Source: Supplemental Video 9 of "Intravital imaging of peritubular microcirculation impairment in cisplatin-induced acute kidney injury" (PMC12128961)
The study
The authors image the exposed left kidney of living, anaesthetised male mice with a video-rate laser scanning confocal microscope, to follow blood flow in the capillaries around the tubules and the behaviour of leukocytes after a high dose of cisplatin (20 mg/kg).

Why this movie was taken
It tests an anti-CD11b antibody, given 24 h after cisplatin and used to functionally inactivate neutrophils. Three panels, left to right: PBS + control IgG, cisplatin + control IgG, cisplatin + anti-CD11b. All are LysM-GFP/+ mice; green is LysM-GFP, marking myeloid cells including neutrophils. Magenta is DiD-labelled donor erythrocytes injected into the blood; they are used to map capillaries that carry red cells, using a maximum projection over 30 s, so magenta appears to be accumulated over time. The red/orange channel is not labelled; the paper notes that tubules autofluoresce. The printed clock runs from 0 to 29 s. No scale bar is visible, and the imaging time after cisplatin is not stated for this movie.

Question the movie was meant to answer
How does the extent and distribution of erythrocyte-carrying capillaries compare among the three treatments?

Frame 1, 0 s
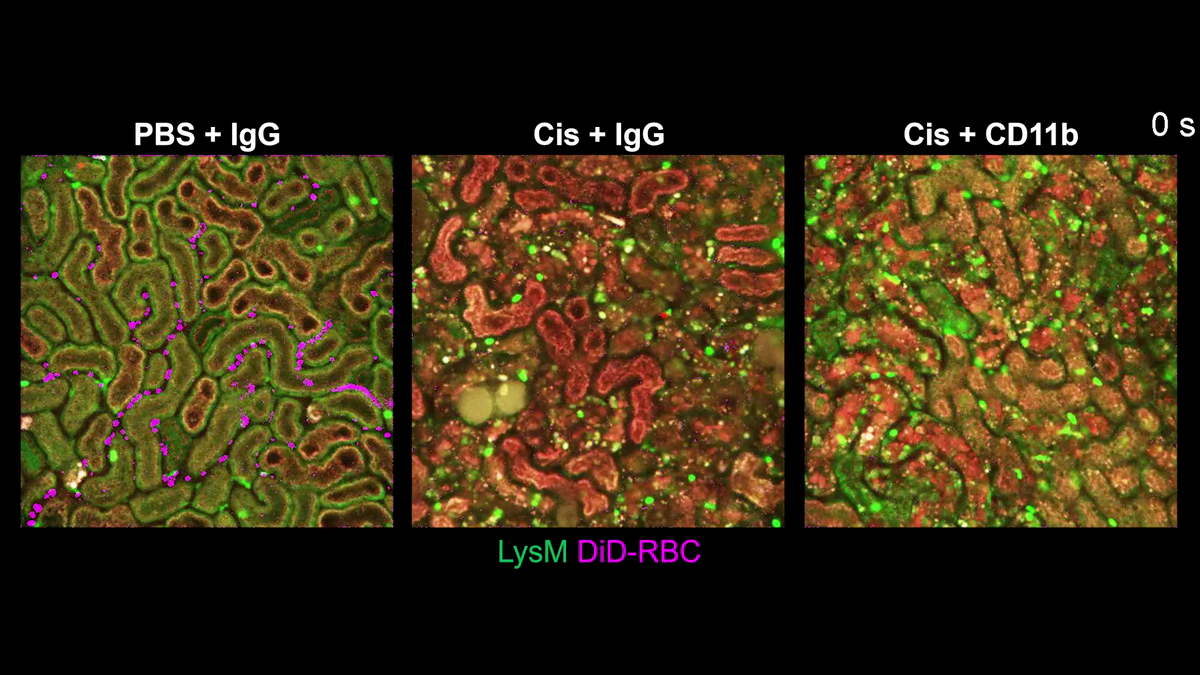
The kidney cortex is packed with tubules, mostly proximal by their thick autofluorescent epithelium, which reabsorb filtrate at high energy cost. Peritubular capillaries, the dark slits between them, bring oxygen and carry the reabsorbed fluid away. Cisplatin is known to enter tubule cells through OCT2 and CTR1 [PMC5535826] and injure them. Neutrophils can then lodge in the narrow capillaries, and CD11b, part of the Mac-1 integrin, supports their adhesion. The experiment asks whether blocking CD11b keeps red cells moving. Only donor erythrocytes carry DiD, so a capillary is mapped once a labelled cell passes through it, and an unmarked one is not necessarily blocked.

In the control, the tubules are smooth and continuous, and DiD marks already form rows between them, as expected of a perfused network; a row may be several cells in line or one cell at successive moments. In cisplatin + IgG, sharply outlined tubules lie among mottled, broken-up ones and bright granules, probably debris. Clearly green LysM-GFP cells are only about as common there as in the control (roughly 20 each); many other bright bodies also shine in the autofluorescence channel and need not be leukocytes. The anti-CD11b field is mottled too and holds two to three times as many LysM-GFP cells, so the antibody has not cleared them, which fits inactivation rather than depletion. Neither injured field shows a DiD track yet, which could reflect poor flow, too little time or few labelled cells.

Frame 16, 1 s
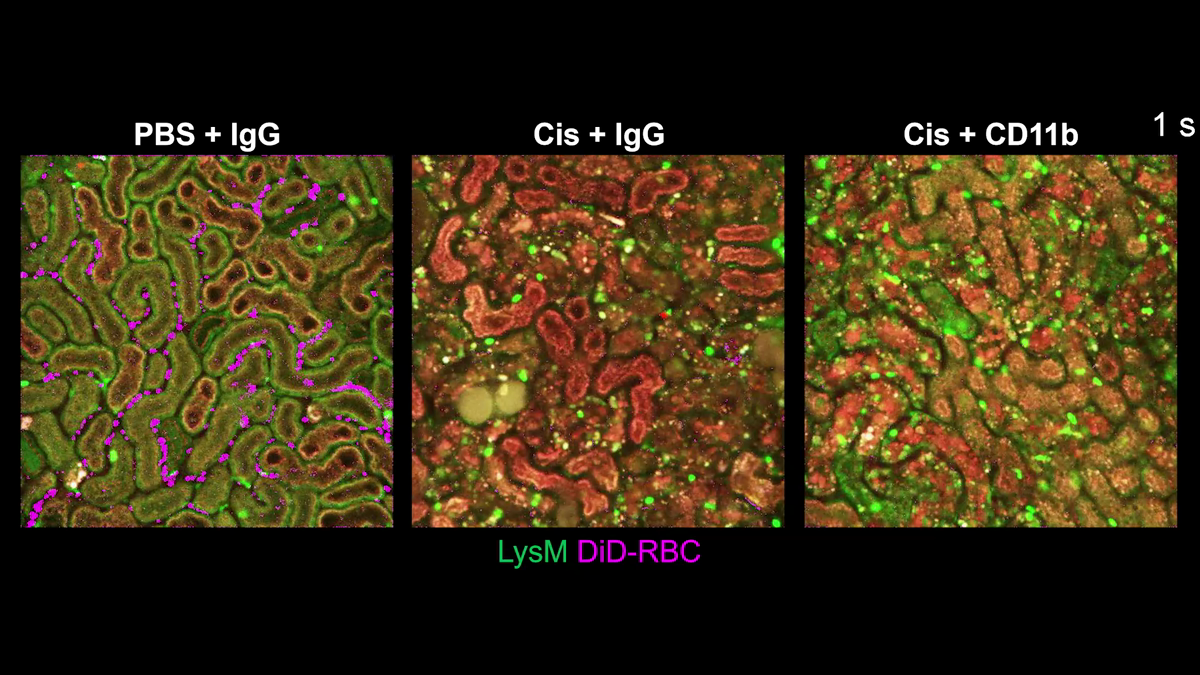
The control kidney keeps delivering red cells to new parts of its peritubular network. Within one second, DiD erythrocytes trace extra capillary segments between tubules that were unmarked before, most clearly in the upper right of the PBS field, and they fill gaps in several existing rows; the marked area rises from about 2 to 3% of the field. Such quick recruitment fits brisk flow through open, branching capillaries, where arteriolar pressure drives cells past the reabsorbing epithelium. Because the projection keeps every past position, the older marks are not stalled cells.

In cisplatin + IgG, a small cluster of faint DiD specks appears near the right edge, too sparse to trace a capillary. The anti-CD11b field shows no track and not even isolated specks. The tissue and LysM-GFP cells look identical in every detail, down to the fine texture, which suggests that they are a still picture laid under the red-cell map. If so, their positions show where myeloid cells lodge but cannot say whether they are moving, so arrest and the antibody's effect on it cannot be judged here.

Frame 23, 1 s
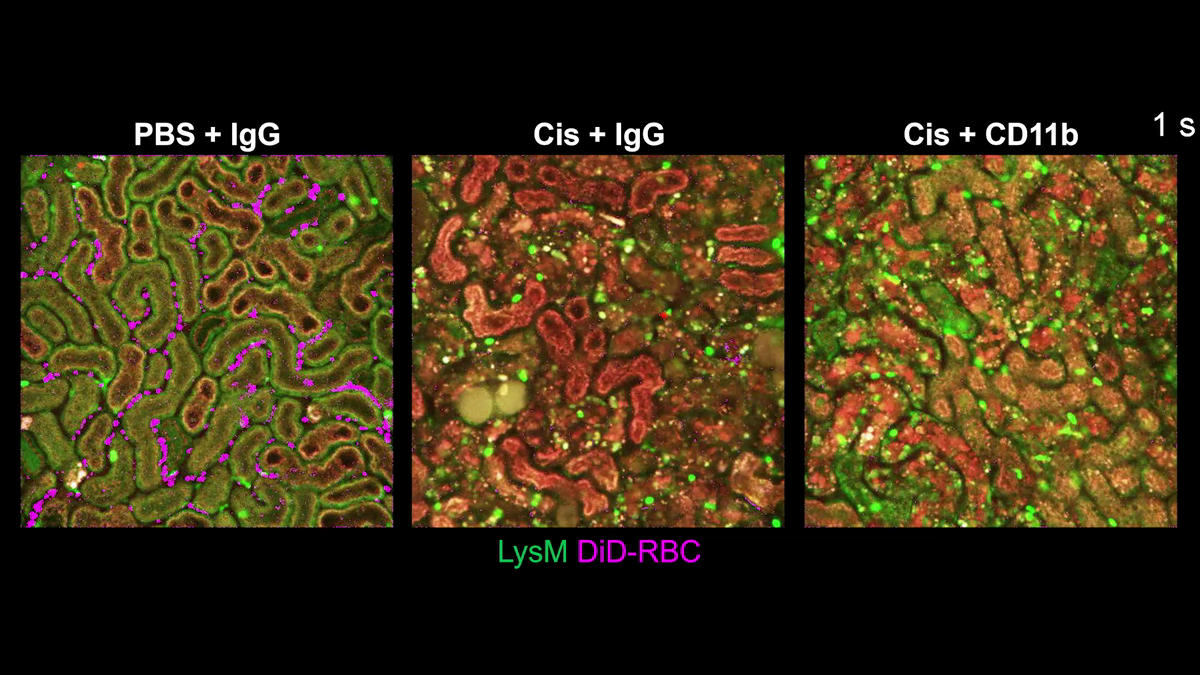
No treatment group changes here, and none could: the red-cell map is refreshed only once per second, and this is still the picture for the same clock second. The lack of new DiD marks in the control kidney therefore does not mean that flow paused, nor does it show that capillaries recruit red cells in bursts. Erythrocytes may have entered further branches in this fraction of a second, but they will appear only at the next refresh.

The same holds for the injured kidneys. Cisplatin + IgG keeps its scattered DiD specks, and anti-CD11b still shows none. The unchanged LysM-GFP cells belong to that same held picture, so their stillness says nothing about whether CD11b-dependent adhesion is holding them.

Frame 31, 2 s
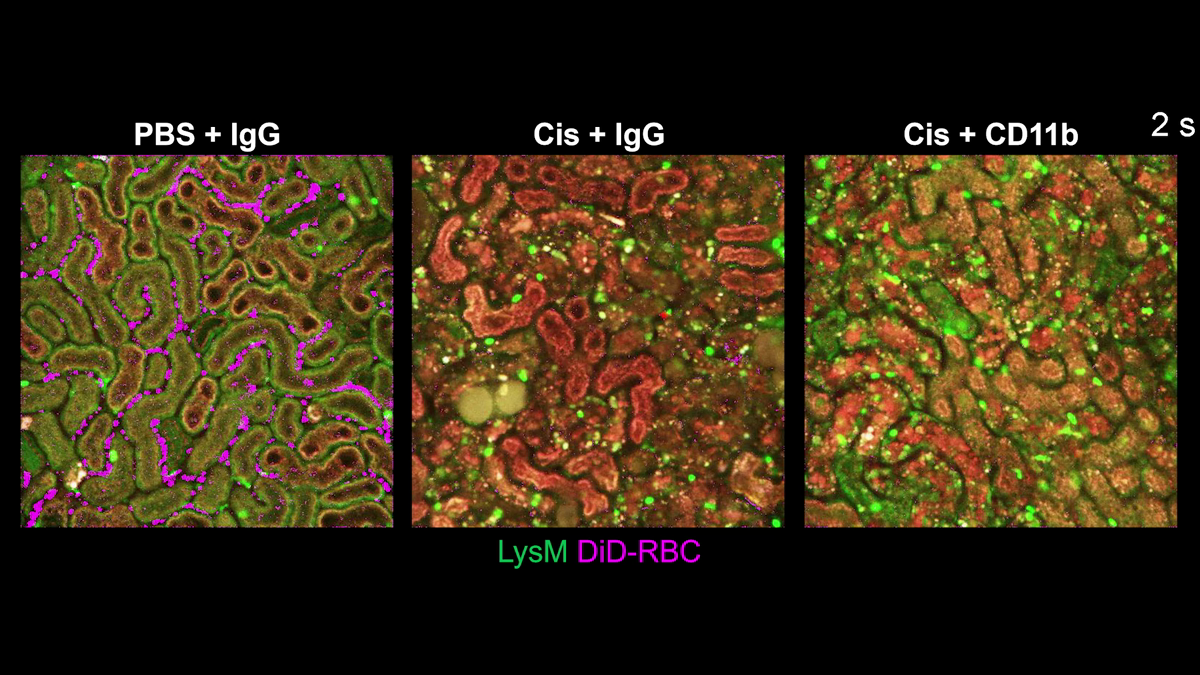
In the control kidney, red cells reach another stretch of the peritubular network, and neighbouring segments begin to join. DiD erythrocytes now trace a long curved capillary beside a proximal tubule in the upper part of the field, running into a junction that was already marked. Elsewhere, new marks close the gap over the bend of a tubule, so its capillary route now arches around it. One or a few labelled cells probably covered the long route within about a second, which fits open, low-resistance branches that bathe each tubule from several sides. The accumulated track does not show which way they flowed.

Cisplatin + IgG gains no convincing capillary track, so its contrast with the control widens, but two seconds cannot separate slow flow from few labelled cells. Similar fine specks lie over control tubule epithelium, where erythrocytes should not be, so isolated specks may be accumulated noise; only the small cluster near the right edge remains a plausible red-cell signal. The anti-CD11b field lacks even this noise, so its map has probably not begun to accumulate, and its blankness is not evidence of poor flow.

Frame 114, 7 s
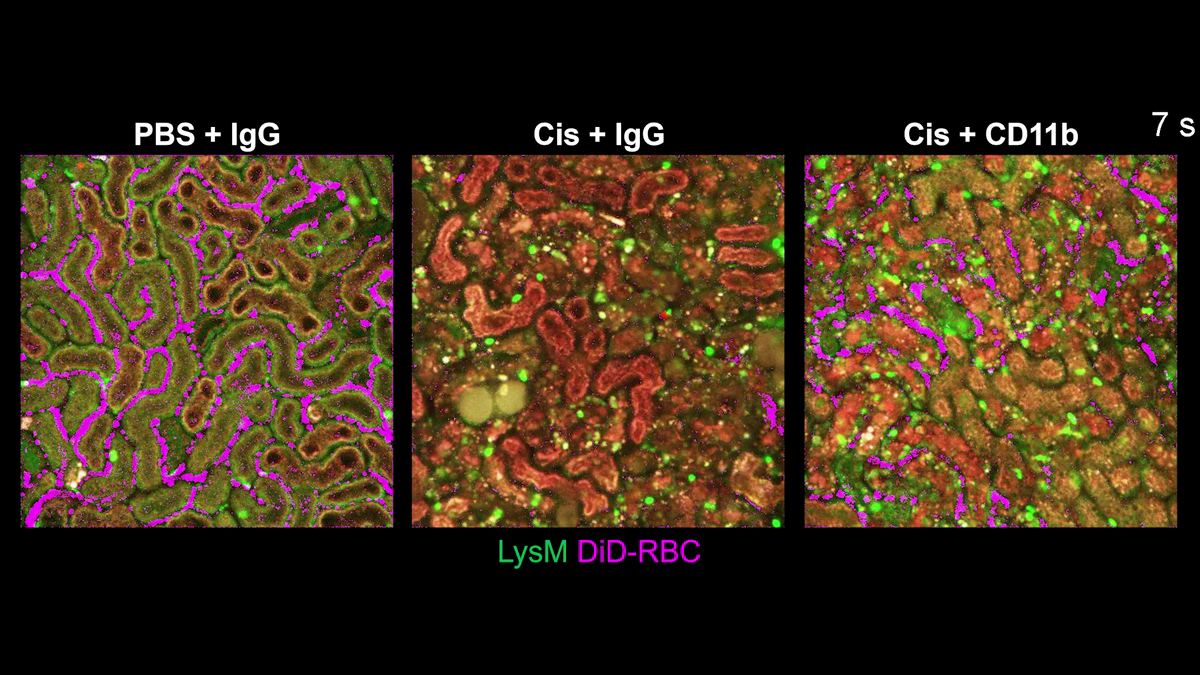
Red cells now move through part of the anti-CD11b kidney. From 4 s, DiD erythrocytes fill dark slits that were empty at 2 s, including a long curve beside a swollen-looking, mottled tubule, confirming these are open capillaries. Most tracks appear by about 6 s, then additions slow. The burst says little about flow rate, because background specks appear at the same moment as the first tracks, as expected if accumulation started about four seconds later here than in the other kidneys. Perfusion is patchy: the compact tubules in the lower right remain almost unmarked, as does a slit beside two LysM-GFP cells. Those cells could be obstructing it, or no labelled cell has passed.

In cisplatin + IgG, the early cluster near the right edge does not grow, but a separate short segment appears below it between 4 and 7 s and is the first convincing red-cell track in this field. The control network becomes more continuous, its marked area doubling to about 10% of the field, against 5% with anti-CD11b and under 0.5% with IgG. The difference fits CD11b blockade easing neutrophil plugging, but these are single fields and no plugging is seen directly.

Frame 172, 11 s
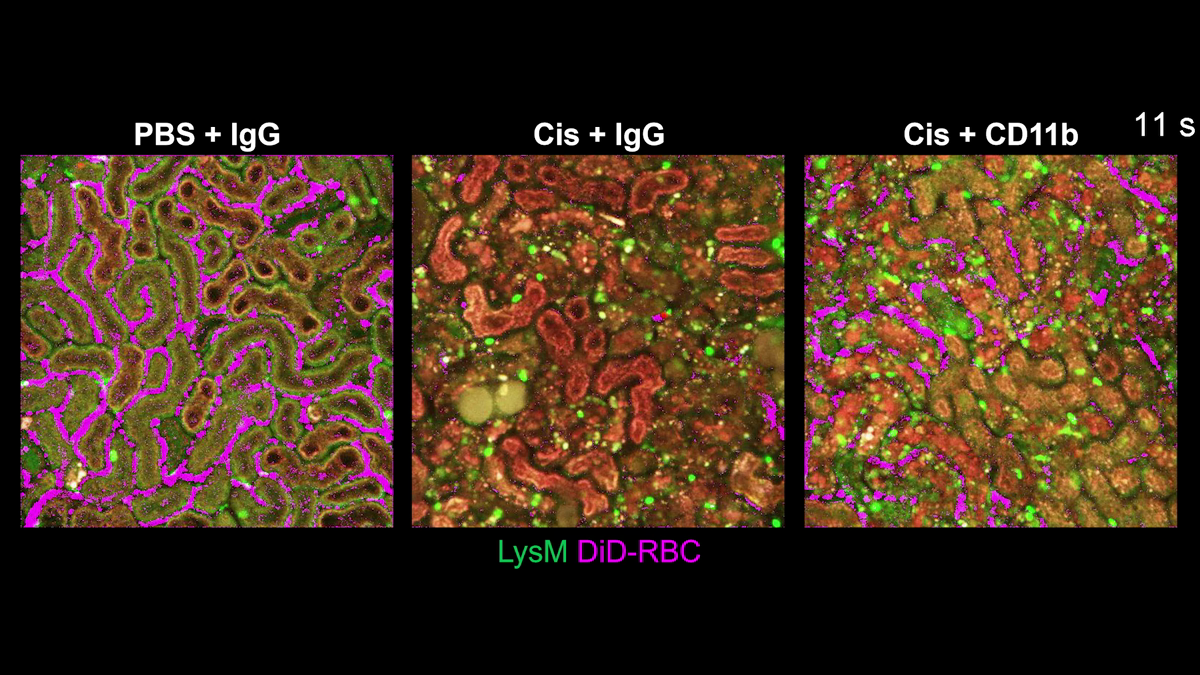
The control kidney is still adding side branches, more slowly than before. Between 7 and 11 s, DiD erythrocytes trace a capillary around a small round tubule that joins an already marked diagonal vessel, and they mark another branch between neighbouring tubules near the right edge. The marked area grows by nearly a third. These side branches were probably open already and waited for a labelled cell. One track that overlaps a LysM-GFP cell extends past it, so a myeloid cell need not block its capillary.

The anti-CD11b kidney gains a long track at its left margin and extends several others, but its compact lower-right tubules stay nearly unmarked. Cisplatin + IgG barely gains beyond its short right-edge segment, apart from a few marks beside a bright body at the left edge. Longer observation makes too few labelled passages a weaker explanation, so real regional underperfusion is more likely, though unproven. The LysM-GFP cells are unchanged over 11 s, but since the tissue picture behind the map appears fixed, this cannot show whether they are arrested, crawling or exchanging with blood.

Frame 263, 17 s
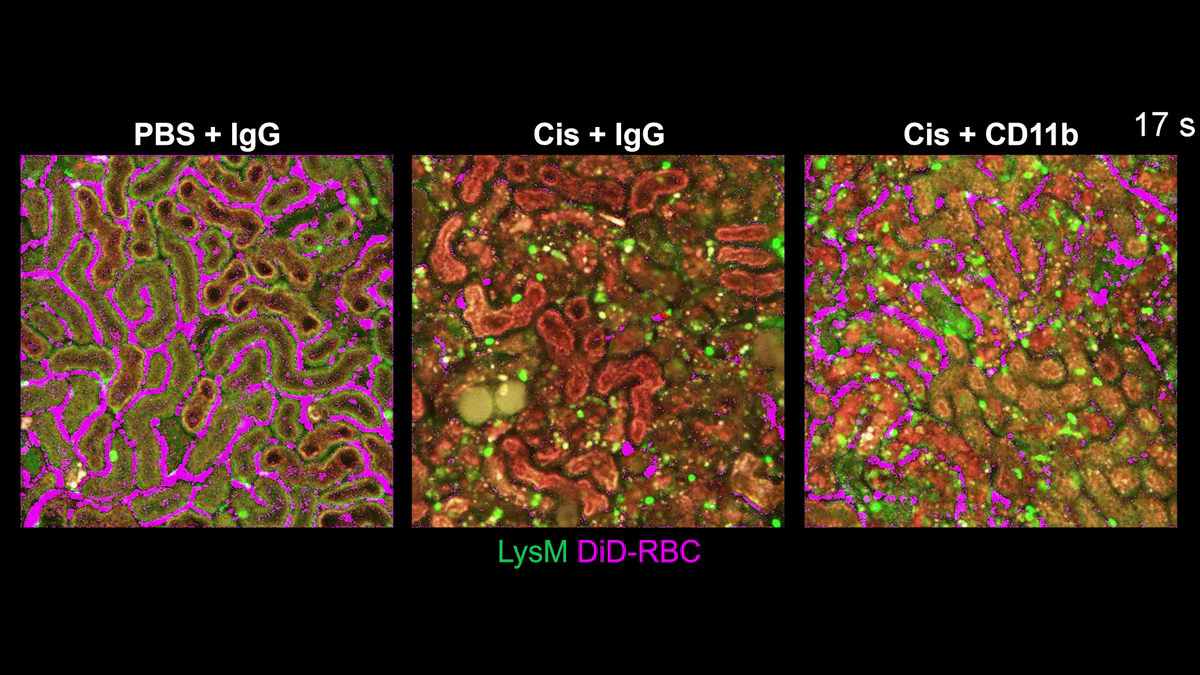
Red cells now pass through more of the anti-CD11b kidney, including capillaries that hold myeloid cells. Between 11 and 15 s, DiD erythrocytes trace a forked capillary beside upper tubules and a long curve around a mottled lower-left tubule; few additions follow. The curve is the slit beside two LysM-GFP cells that I suggested might be obstructed, and the fork also overlaps two LysM-GFP cells, so myeloid cells seen at these places do not fully and lastingly plug them. Because the LysM-GFP picture appears to be a still, the movie cannot tell whether each cell was there as the red cells passed. Blocking CD11b may leave neutrophils resident but less obstructive, though a lone adherent cell may always leave room, and these slits may simply have waited for a labelled cell.

The compact lower-right tubules stay nearly unmarked, so perfusion remains regional. Cisplatin + IgG gains isolated DiD patches, possibly erythrocytes crossing the focal plane or slowed in short segments, and a short curved segment builds up past a bright body at its left edge, with no connected network. The control mainly consolidates existing routes, suggesting most of its open capillaries are already mapped.

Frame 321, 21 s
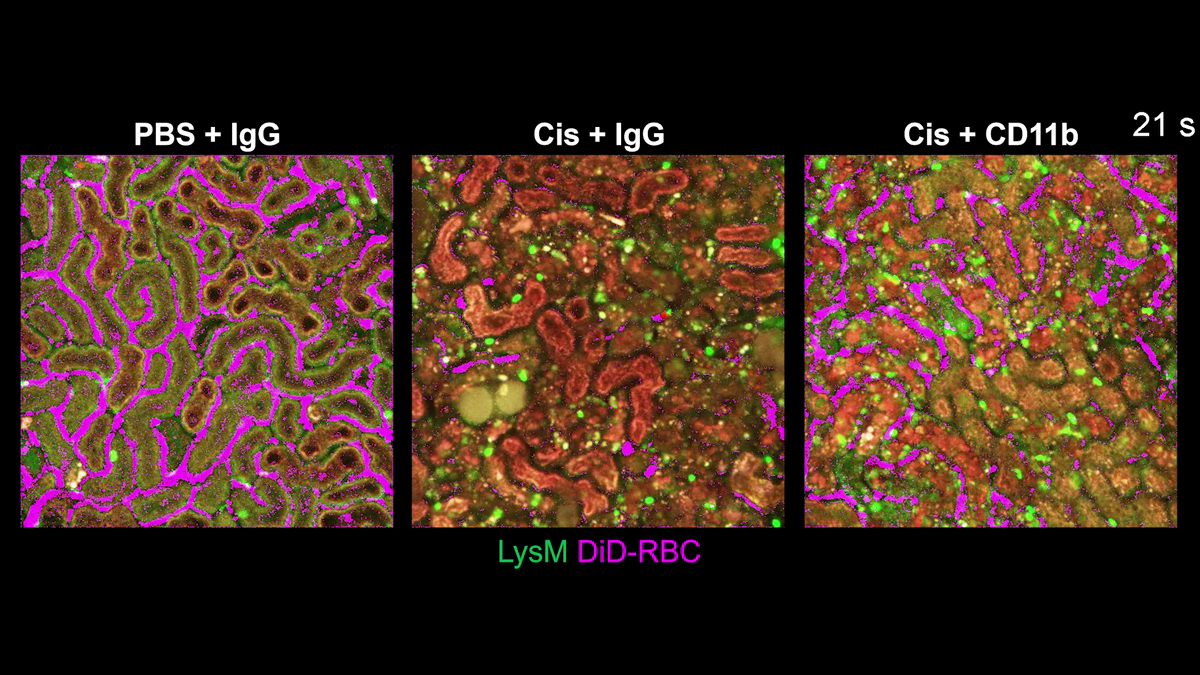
A capillary in the cisplatin + IgG kidney turns out to be open. For about 20 s it carried no detected labelled cell. Then, within roughly the next second, DiD erythrocytes trace a long, nearly straight route with one gap, just above the paired round autofluorescent bodies. Such a fast passage, probably by one or a few cells, means this branch was not permanently plugged. The limit here may be how rarely red cells enter, perhaps because upstream obstruction or constriction diverts them, although few labelled cells in the circulation would look the same. My earlier regional underperfusion reading should therefore not be taken to mean that unmarked capillaries are closed.

In the control, a track beside an upper-right tubule extends over 2–3 s until it overlaps a LysM-GFP cell. It is not clearly marked beyond, so that cell could be slowing red cells locally, or the vessel may leave the focal plane. The anti-CD11b kidney keeps gaining: a curved vessel near its right margin fills in and several tracks widen, but its lower-right tubules remain sparsely supplied.

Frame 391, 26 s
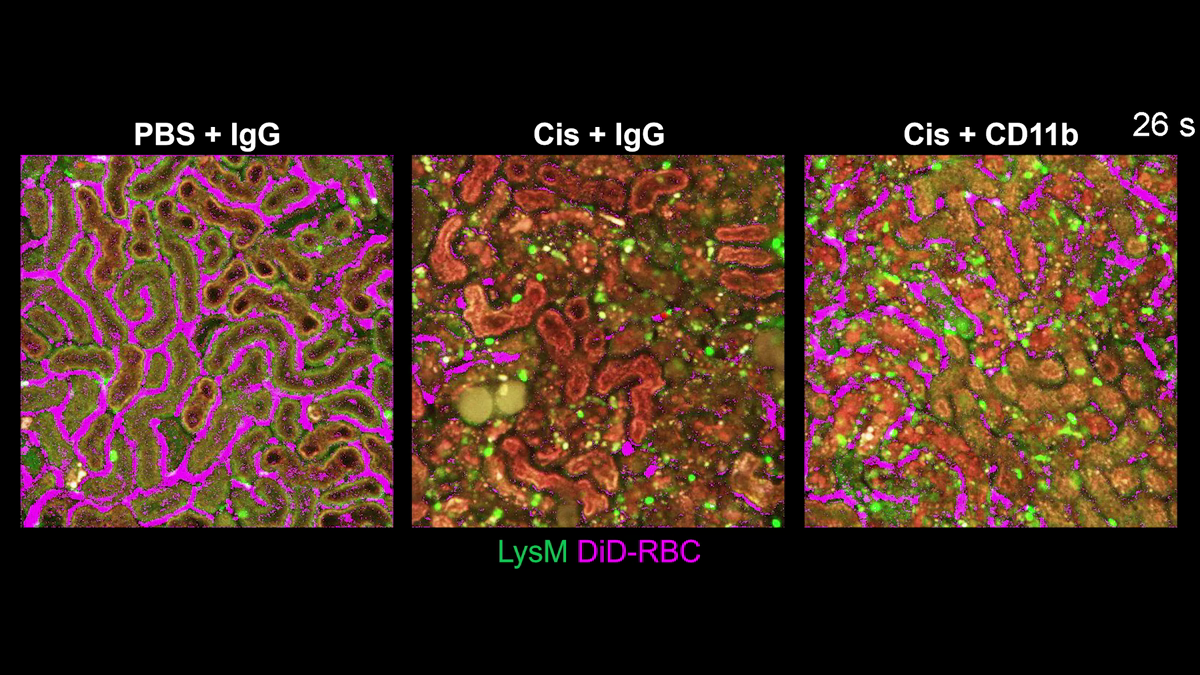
Red cells now reach a small branching patch of the cisplatin + IgG kidney, rather than a single isolated capillary. At 22 s, a second after the straight route filled, DiD erythrocytes mark a lower branch at the left edge, next to the paired round bodies, and a patch beside the straight route follows by 24 s. At 24–25 s the short curved segment already present beside a bright body lengthens to the left edge. Neighbouring branches lighting up within seconds of one another suggests that they share a feeding vessel, and that flow into it is intermittent, though a chance run of labelled cells would look similar. The curve was built in at least two episodes, so this corner was not wholly unsupplied before. The curve runs up to the bright body, debris or perhaps a myeloid cell, with only a broken link beyond; that could be a partial obstruction or a vessel leaving focus.

My earlier "no connected network" no longer holds for this corner, but most of the field stays unmarked. The control gains only small patches between tubules. Anti-CD11b adds at least as much marked area as IgG, mostly by extending known routes, such as the diagonal vessel that now reaches the right edge, and keeps its much wider but regional coverage.

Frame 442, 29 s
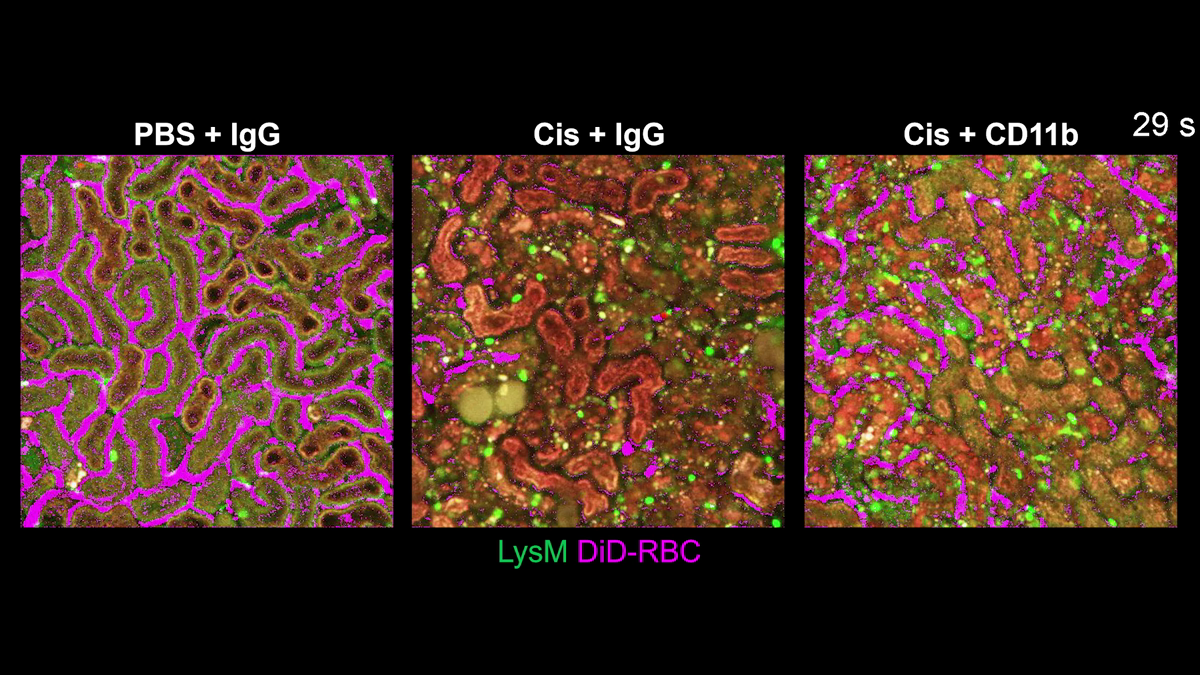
Red cells enter one more side branch in the anti-CD11b kidney, at the margin of its poorly supplied region. In the last second, DiD erythrocytes trace a short branch off the diagonal vessel near the right edge, heading toward a round tubule with a dark lumen. In that same second marks build up on the tubule's far side, beside a LysM-GFP cell, so one capillary may arch over it, though the link is not traced. This late filling again shows that an unmarked branch can be open but rarely entered. The compact tubules below gain little.

The control closes a few remaining gaps, and cisplatin + IgG gains little more than a short mark near its left edge. After 29 s, the control shows a nearly continuous peritubular network marking about 20% of its field, anti-CD11b wide but uneven coverage at about 11%, and cisplatin + IgG only about 2.5%, mainly small patches at its two sides. With LysM-GFP cells abundant, this fits CD11b blockade easing obstruction without removing myeloid cells. Single fields, with possibly unequal labelled-cell numbers and no pretreatment map, cannot prove it.

